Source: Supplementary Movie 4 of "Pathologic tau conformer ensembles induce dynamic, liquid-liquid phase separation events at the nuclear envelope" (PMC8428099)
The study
The authors add brain extracts containing misfolded tau to cultured human cells that make fluorescent tau, and follow what the tau in the living cells does.

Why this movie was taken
It is part of the live imaging of tau inclusions in seeded cells. The cells are a clonal HEK293-derived line (DS1) stably expressing the four-repeat domain of human tau with two disease mutations (P301L and V337M, also written V377M in the paper) fused to YFP. They were seeded with S1 brain fractions from aged TgTau P301L mice with neurological signs. The single grey channel appears to be tau-YFP: dispersed signal is soluble tau, and compact bright spots are tau inclusions. One confocal plane near the bottom of the cells (Z4) is shown; a companion movie shows a higher plane (Z7) of the same cells. One frame every 5 min; the printed clock (apparently h:min) runs from 00:00 to 04:30, although the caption says 5 h and 60 frames. Imaging is stated to be at 6 days after seeding. Scale bar 10 µm.

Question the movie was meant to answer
How do tau inclusions, and the cells that hold them, behave over several hours in this focal plane?

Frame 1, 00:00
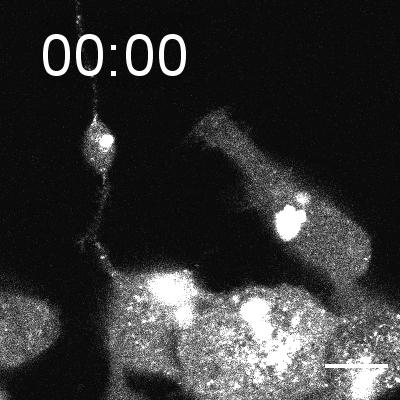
These HEK293-derived cells make the repeat domain of tau, the microtubule-binding region that also forms the core of tau filaments, fused to YFP. In the study's control movie, cells given extract without seed-competent tau show only even, dispersed tau. In other work, misfolded tau that enters the cell templates the soluble protein, so monomers add to growing aggregates, which can fragment and make new seeds. Chaperones, proteasomes and autophagy oppose this, and division shares aggregates between daughters. Filming six days after seeding tests whether established inclusions grow, fuse, split, move between places or disappear, and how their host cells fare.

Aggregation is already advanced, yet soluble tau persists. The elongated cell holds one lobed inclusion about 5 µm across with a small satellite, while dispersed tau-YFP fills its cytoplasm. The crowded middle cell carries a large inclusion among many speckles; in the higher plane its nucleus is ringed by tau and holds round tau spots, so some speckles probably lie on or under the nucleus. The far-left cell shows only dispersed tau here. A thin, beaded thread runs from one clustered cell across open space and out of the field. It bears a swelling with an inclusion about 2.5 µm wide. Its other end is unseen, so the inclusion could belong to this cell or come from another.

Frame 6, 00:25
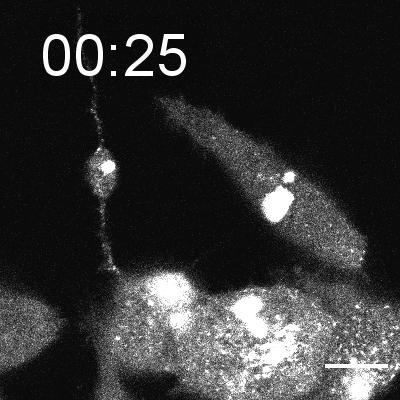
The cells stay motile while carrying their inclusions. The elongated cell extends its front by roughly 7 µm and tapers its blunt rear, losing contact with dim cytoplasm beside the cluster. That cytoplasm probably belongs to a further neighbour: the higher plane shows a separate inclusion there, just above. The elongated cell's large inclusion moves 3-4 µm in the direction of advance, with the satellite keeping almost the same spacing, so both are probably embedded in the advancing cytoplasm. The satellite looks more compact, but a slight focus change could explain that as easily as added tau.

The inclusion on the thread does travel: it moves about 4 µm toward the clustered cell, mostly after the first 10 minutes, together with its whole swelling. The segment ahead of it straightens and its kink shifts toward the cell body. Tension could be pulling the swelling in, but a cargo wider than the thread would also travel as a moving bulge, so motor- or actin-driven transport, or flow, remains possible.

In the cluster, large inclusions and speckles persist, with no clear fusion, splitting or clearance.

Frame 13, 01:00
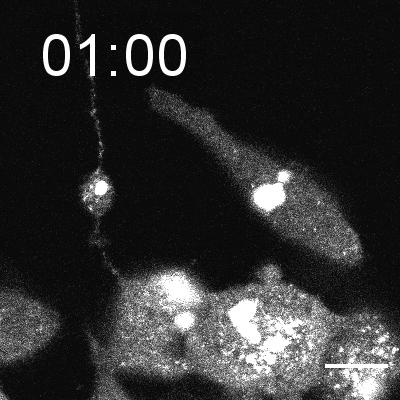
A neighbour's thin, dim cytoplasm between the elongated cell and the cluster leaves this plane by 01:00. A dark seam separated it from the middle clustered cell earlier, and in the higher plane dim cytoplasm still fills the gap, so it has mostly lifted or moved rather than been drawn in by the middle cell. The middle cell's own outline becomes more convex, and at 01:00 a bulge about 4 µm wide shows at its free edge. The higher plane has a bulge on the same margin before and at this time, so this is probably a surface bulge dipping into view, not sudden rounding. Its speckles look more clustered beside the large inclusion, but a shift of the section could produce that.

The inclusion on the thread moves another 3-4 µm toward the cluster inside its swelling, almost all by 00:45, then pauses. A tau bead on the thread behind it holds its place within about 1 µm, so the swelling seems to slide along a standing thread.

The elongated cell narrows at its front. Its large inclusion shifts about 2 µm and reorients, closing the gap to its satellite. They now touch or overlap, yet remain distinguishable: contact, not demonstrated fusion.

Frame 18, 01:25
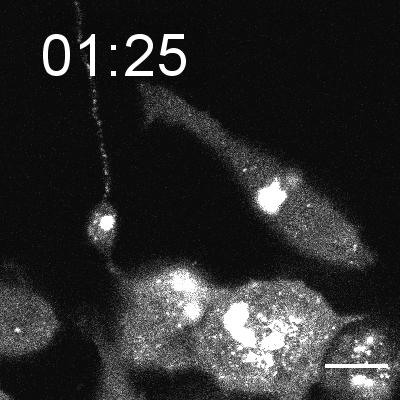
The inclusion on the thread keeps approaching the cluster, now about 5-6 µm closer. It is nearly still for the first 5 minutes, then accelerates. Its whole swelling moves and tapers toward the cell as the link ahead shortens and thickens. The thread behind lengthens to match and stays straight, and a bead on it shifts less than 1 µm. The thread as a whole is therefore not being hauled in; the swelling probably slides along it, driven by local pull, flow into the cell or transport, which these frames cannot separate.

The middle clustered cell's bulge leaves this plane within 5 minutes but persists in the higher one, so it has not been resorbed. The cell keeps its inclusions and shows no sign of mitosis. Its right-hand neighbour separates into a rounder profile with fewer visible speckles; detachment from this plane could explain that without clearance.

The elongated cell's satellite stays distinct until 01:20, then abruptly becomes dim and diffuse. It remains compact just above, so it moved out of focus and neither dissolved nor fused. The far-left cell shows a small spot; similar spots are present above by 01:20, so an aggregate entering this plane is likelier than a new one.

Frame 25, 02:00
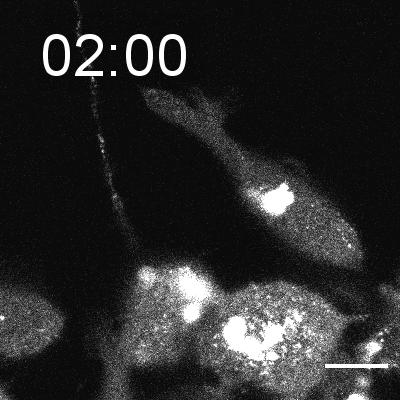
The clustered cell takes in the inclusion from the thread, so a tau aggregate enters its cell body from outside it. The inclusion creeps about 2.4 µm from 01:25 to 01:35, then covers about 3.6 µm in the next 5 minutes as the swelling shrinks around it. In the higher plane the cell raises a pointed tip toward it at 01:40. By 01:50 it lies inside the cell's margin, and it slows. The swelling's cytoplasm probably drains in with it. The thread stays straight, attached and nearly fixed, still leading out of the field. The authors call it a tunnelling nanotube-like extension that transfers tau; no donor cell is visible here, so retrieval of the cell's own aggregate is not excluded. In cultured neuronal cells tau fibrils moved through such tubes at about 2.8 µm/min (PMC5096005); this larger body peaks near 0.7. Once inside, the inclusion blurs here but is sharp above, so it rises and does not dissolve. It stays about 7 µm from the cell's larger inclusion.

The middle cell's large inclusion and neighbouring aggregates form a nearly continuous arc, though saturation hides whether they have merged. A small bulge at the junction of these cells shows briefly at 01:40. The elongated cell puts out a side protrusion near its front.

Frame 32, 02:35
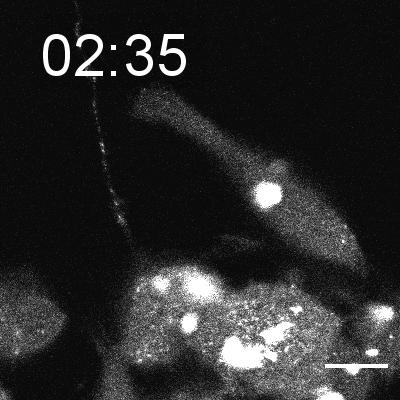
The inclusions rearrange within their cells without becoming one mass. In the middle clustered cell, the apparent arc opens between 02:10 and 02:20, leaving an elongated aggregate and a small compact one beside the large inclusion. Part of that arc was therefore adjacent bodies rather than one fused body. The higher plane shows the large inclusion pressed against the nucleus and creeping round its edge, so it is a juxtanuclear body on the move, not a free one.

The clustered cell draws the inclusion it took in another 2-3 µm inward. It dims here at 02:25-02:30 while staying sharp above, then returns by 02:35: it bobs in height and persists. The cell's two larger inclusions, almost touching before, separate by 1-2 µm, so proximity alone does not make them coalesce. The thread remains in place, with no second inclusion following.

The elongated cell retracts its side protrusion by 02:05 and keeps a small bulge beside the inclusion from about 02:20. The inclusion goes from lobed to round here but stays irregular above, which favours turning or a different section over compaction. Dispersed tau-YFP shows no obvious depletion. The far-left cell's spot disappears by 02:25; others remain above.

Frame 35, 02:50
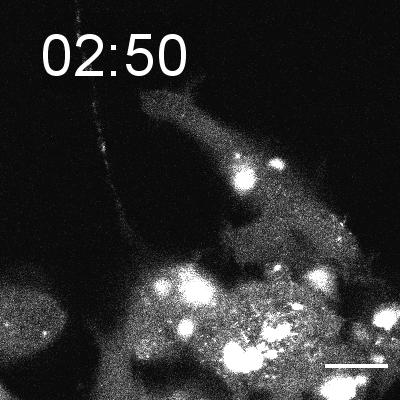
The elongated cell's inclusions now move independently. The large one advances 4-5 µm toward the narrow end at a near-steady pace while the cell front draws back slightly, so internal movement, not just whole-cell migration, carries it. The satellite, again bright within the small side bulge, stays nearly still, and the gap between them widens, so they have not fused.

A neighbouring cell crawls in along the elongated cell's flank. It sends a thin lamella first, a wisp at 02:35 that spreads into a broad sheet. In the higher plane its rounded body presses against the elongated cell from 02:40, with its own inclusion behind. That inclusion reaches this plane as a dim patch at 02:40 and as a body about 4 µm wide at 02:50. It was already present above, so it was carried down into view and not assembled in minutes. A bump on the middle cell likewise gains a compact spot, which the higher plane held before, and small spots return in the far-left cell.

The middle cell's nucleus also turns: its internal tau spots swing by roughly 15° as the large inclusion goes round with them.

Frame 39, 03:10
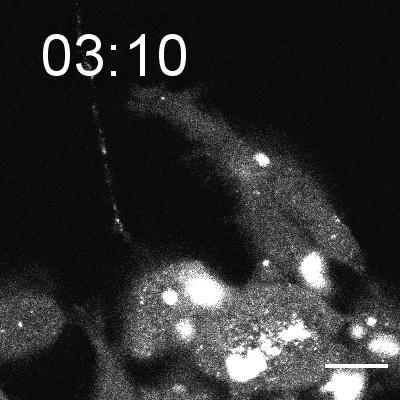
The elongated cell's large inclusion rises through the cell while its satellite stays low. The large one creeps forward less than 2 µm, dims and blurs from 03:00, and leaves only a faint haze here by 03:10, when it is still bright and compact in the higher plane. It has been lifted, not dissolved, and dispersed tau-YFP shows no obvious rise. The satellite stays bright and moves about 2.5 µm toward the front, so this is not a general focus shift.

The neighbour keeps spreading along that cell's flank, and its ragged leading edge draws in only between 03:05 and 03:10. The inclusion at its rear brightens, mostly by 03:00, and elongates to about 6 µm, as more of an existing body enters the plane.

In the middle cell the nucleus turns by about another 15° with the large inclusion. Above that inclusion, the small compact aggregate and the irregular mass close on each other and touch by 03:05-03:10. That could be fusion or just contact; earlier arcs reopened. Nearby, the right-hand cell's inclusion shifts about 4 µm, and two round spots become distinct.

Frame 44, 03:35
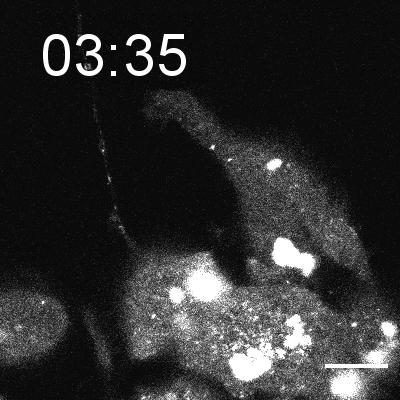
The inclusions mostly change shape, height and contacts rather than grow. The neighbour's large one becomes two-lobed by 03:20, turns, and moves about 3-4 µm inward. Its lobes stay joined, so this could be early splitting or just a different face of one irregular body.

In the right-hand cell, the two round spots touch at 03:15 and appear as one compact body from 03:20. They travel together afterwards, which makes coalescence plausible, though overlap could look the same. That body meets the larger inclusion at 03:25 and parts again by 03:30, so contact need not bind.

The elongated cell withdraws its front about 2-3 µm. Its large inclusion stays absent here; it now blurs in the higher plane too but remains as a clear haze, so it has probably climbed above both planes.

In the clustered cell, the lower inclusion fades to haze while staying compact above, so it has left this plane. The inclusion that came in along the thread moves the other way, toward the cell's large inclusion, and now lies about 5 µm from it, centre to centre, with their edges almost touching.

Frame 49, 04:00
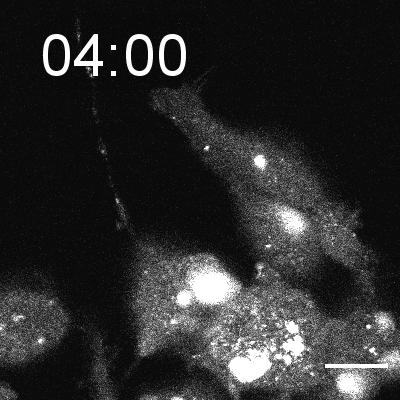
Host cells keep carrying and turning their inclusions, with no clear splitting or clearance. The neighbour's two-lobed inclusion travels about 5 µm along the elongated cell's flank toward that cell's front, nearly steadily until 03:55. Its lobes never part, which weakens the early-splitting idea. The leading lobe blurs first, at 03:55, and the body is hazy by 04:00 but sharp in the higher plane, so it is tilting up as the cytoplasm carries it. The elongated cell's satellite stays sharp and moves about 2 µm the same way, arguing against a general focus shift.

In the clustered cell, the inclusion that entered along the thread comes up against the edge of the cell's large inclusion around 03:55. They remain two bodies.

The middle cell's irregular mass opens into separate compact bodies by 03:50. The join at 03:05-03:10 was therefore probably contact rather than fusion, though fragmentation cannot be excluded.

The right-hand cell's compact body leaves this plane within 5 minutes, at 03:55. A compact body remains at that site above, so it was lifted and not dissolved.

The elongated cell's narrowed front shows fine fibres from 03:50, perhaps filopodia or retraction fibres.

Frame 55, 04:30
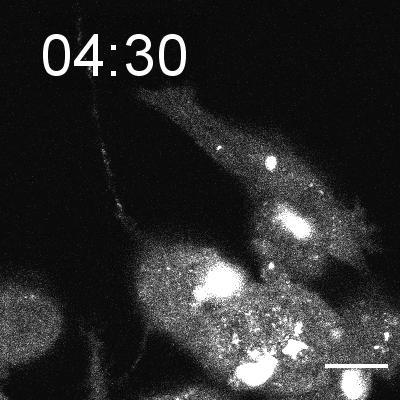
The inclusions persist while their host cells keep reshaping and turning them. The neighbour's hazy one brightens, fades at 04:10 and 04:20, then returns as a saturated rod about 7 µm long by 04:30. In the higher plane it stays bright and 7-8 µm long throughout, so it is tilting or bobbing and not dissolving and reassembling.

The clustered cell pulls in its pointed lower corner by 04:10, leaving a thin retraction fibre, and rounds up while the long thread stays attached. The thread's tau signal is about half what it was at 01:40, so it has thinned or emptied. The inclusion that came in along it now abuts the cell's large inclusion and appears joined by 04:30. Fusion is possible, but other contacts reopened, and saturation hides any boundary. The middle cell's compact bodies regroup similarly, apart from a small upper one.

The far-left cell's spots vanish here by 04:25 but remain above. The elongated cell's large inclusion still shows as haze above. No division or clear clearance is seen in 4.5 h, and dispersed tau-YFP remains alongside the inclusions; slow growth or turnover cannot be excluded.

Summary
Tau-YFP repeat domain exists in these cells as dispersed protein and as inclusions; control cells without seed-competent extract show only the dispersed form. At 00:00 aggregation is already advanced, and over 4.5 h the visible activity is movement. The main event is at a thin, beaded thread that joins a clustered cell and runs out of the field. A swelling with an inclusion slides about 18 µm along it by 01:40, slowly and then faster, and the inclusion is inside the cell by 01:50. It stays compact, moves inward and lies against that cell's large inclusion by about 03:55-04:30. The thread itself hardly shifts. The elongated cell advances by 00:25; its large inclusion moves forward by 02:50, then rises out of this plane by 03:10. A neighbour crawls along its flank from 02:35, bringing its own inclusion into view at 02:50. The middle cell's aggregates rearrange around and under a turning nucleus that carries tau on its rim and inside. Dispersed tau persists, and no division or lysis is visible.

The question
The movie answers it well for movement and poorly for turnover. Inclusions persist, travel, turn and make contacts that often reopen, while host cells protrude, retract and bulge without evident death (00:00, 01:25, 02:35, 03:35, 04:30). Entry of an inclusion along a thread is the clearest event, between 01:25 and 01:50; the authors read it as transfer through a tunnelling nanotube-like extension. The donor end is outside the field, so transfer from another cell is likely but not shown. The disappearances checked in the higher plane, including that of the elongated cell's large inclusion, are mainly changes of height, not clearance. Growth and fusion remain unresolved: the large inclusions are saturated, and the contact joined at 04:30 has no later frame to test it. A control field of different cells cannot tell whether inclusions alter host behaviour.

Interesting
1. An aggregate several times wider than the thread enters a cell along it. A bead on the thread stays within about 1 µm while the swelling passes on, which argues against the whole thread being reeled in. I am confident of the entry and sliding, not of the motor or the donor. Tau aggregates have been found inside nanotubes between neuronal cells, and their transfer needed cell contact (PMC7721367); tau fibrils moved in such tubes at speeds fitting actin-based motility (PMC5096005). A wider field, donor and acceptor cells with different tags, and actin, myosin or microtubule inhibitors would test this.

2. Neighbouring cytoplasmic inclusions touch and part. They may be solid, or kept apart by membranes or a filament cage. In another clone of this study, by contrast, droplet-like spots inside nuclei merge within about half an hour. Unsaturated volume imaging, photoconversion of single inclusions and FRAP would test whether material state explains the difference.

3. Cells in one field hold different aggregate forms: compact inclusions in the elongated cell; a tau-ringed nucleus, spots inside it and a juxtanuclear mass in the middle cell. Different tau conformers, aggregate age, expression level or clearance could explain this. The difference is clear in two planes; its cause is a guess. Subcloning and following whether each form is kept through divisions would help.

